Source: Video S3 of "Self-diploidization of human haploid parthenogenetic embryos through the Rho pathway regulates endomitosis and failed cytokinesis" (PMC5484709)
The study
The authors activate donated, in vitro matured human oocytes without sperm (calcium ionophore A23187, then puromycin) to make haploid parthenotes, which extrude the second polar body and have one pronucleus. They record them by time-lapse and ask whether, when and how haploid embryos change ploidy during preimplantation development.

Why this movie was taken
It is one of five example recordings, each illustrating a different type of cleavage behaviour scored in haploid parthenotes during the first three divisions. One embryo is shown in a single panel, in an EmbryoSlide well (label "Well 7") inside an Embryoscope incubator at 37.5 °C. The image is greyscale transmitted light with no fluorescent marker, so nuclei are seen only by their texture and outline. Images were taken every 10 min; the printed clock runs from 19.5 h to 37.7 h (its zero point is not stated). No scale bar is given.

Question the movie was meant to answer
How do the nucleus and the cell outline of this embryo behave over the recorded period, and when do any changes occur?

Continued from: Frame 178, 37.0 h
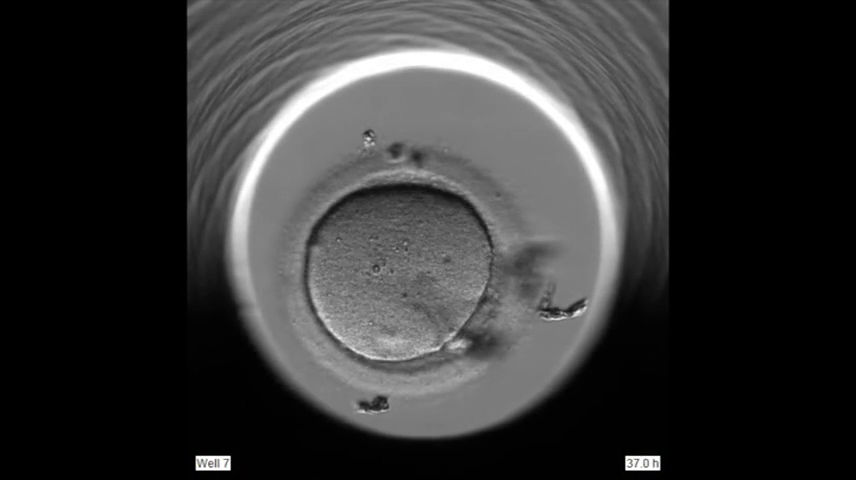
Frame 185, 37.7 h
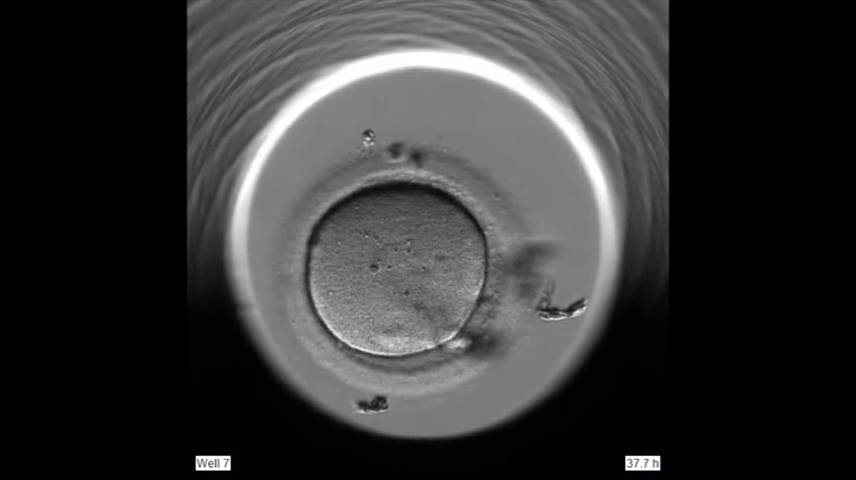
The embryo keeps rounding up as a single cell, which strengthens the case that it is entering a second mitosis. The contraction that rested on one frame at 37.0 h is now sustained: the outline draws in by a further 4% in width and 3% in height, leaving a nearly circular cell with a sharp rim. Rising CDK1 activity and cortical actomyosin tension would do this, as at 24.1 to 25.8 h. Slow shrinkage of a failing cell remains possible, but the first contraction was reversible.

Neither nuclear area nor its nucleolar-precursor-like bodies return. Only scattered granules remain, shifting slightly, as expected if the envelopes have opened. The small sphere persists with a darker, less distinct rim, still favouring a vacuole.

The recording ends without any furrow, about 13.6 h after the first presumed breakdown. The embryo therefore probably completed a nuclear cycle without cytokinesis, and probably carried two nuclei between its two mitoses, a route by which a haploid cell could become diploid. Whether the chromosomes segregated evenly, and what its ploidy is, cannot be read here.

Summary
A haploid parthenote must couple two CDK1-governed processes: the nucleus opens so that a spindle can separate the chromatids, then an actomyosin ring divides the cell. In this embryo they probably became uncoupled. From 19.5 to about 24.0 h it was in interphase, with a faint pronucleus intermittently visible near the cell centre. Between 24.0 and 24.1 h the pronucleus disappeared, and the cell rounded up for about two hours, narrowing by some 8% by 25.8 h. From 26.3 to about 27.0 h it relaxed steadily toward its interphase shape without furrowing, marking probable mitotic exit. A faint ring at 28.2–28.7 h may be the first sign of a new nucleus. From 30.5 h one, and from about 31.2 h two, adjacent rounded areas shaded like the original pronucleus formed near the cell centre and persisted to about 36.8 h: probably two nuclei in one cytoplasm. By 37.0 h both had largely faded while the cell contracted again, as if entering a second mitosis. Poor spindle assembly without sperm centrioles could explain the failure. In haploid mouse embryos, too little DNA for the cytoplasm weakens spindle and contractile ring, but only from the second mitosis (PMC12800424). Neither structure is visible here.

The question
The movie answers most of it. The cell outline is clear: the embryo stays one cell throughout, contracts from 24.0 to 25.8 h, relaxes from 26.3 to 27.0 h, holds its shape, then contracts again from about 36.8 to 37.7 h, with no furrow. A sibling haploid parthenote began to change shape for division 3.0–3.4 h after losing its pronucleus, so cleavage here did not just run late. The first nuclear loss, between 24.0 and 24.1 h, is well supported. Nuclear re-formation (about 28–31 h) and the second loss (36.8–37.0 h) rest on faint rims, shading and bright bodies; two nuclei is the best reading but tentative. A nuclear cycle without cytokinesis, an endomitosis that could make the embryo diploid, fits best, but DNA content is not shown.

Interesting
First, the fine cytoplasmic texture weakens by about a tenth when the pronucleus is lost, recovers after the cell relaxes, and weakens again after 37 h. Two sibling parthenotes show the same drop at pronuclear loss. Organelles or ER may reorganise with CDK1 activity, giving a label-free cell-cycle readout. The first hour cannot be used, because compression smooths it. ER and CDK1 reporters with uncompressed images would test the idea.

Second, the oval body beside the pronucleus fragments at 24.0–24.1 h, as the nucleus is lost, and leaves a small sphere that lasts to the end. Mitotic remodelling of a vacuole or smooth-ER disc could do this, or a small second nucleus could be breaking down. The timing is clear but the identity is not; ER, lamin and DNA dyes would decide.

Third, the outline contracts twice, by about 8% and then 9% in width, each time as nuclear structure is lost, whereas two sibling parthenotes, already rounder, hardly change in outline area when their pronuclei are lost. Rounding of a flattened, soft egg explains both size and reversibility. Water loss from a failing cell could add to the second; 3D volume imaging, myosin inhibition and longer recording would separate them.

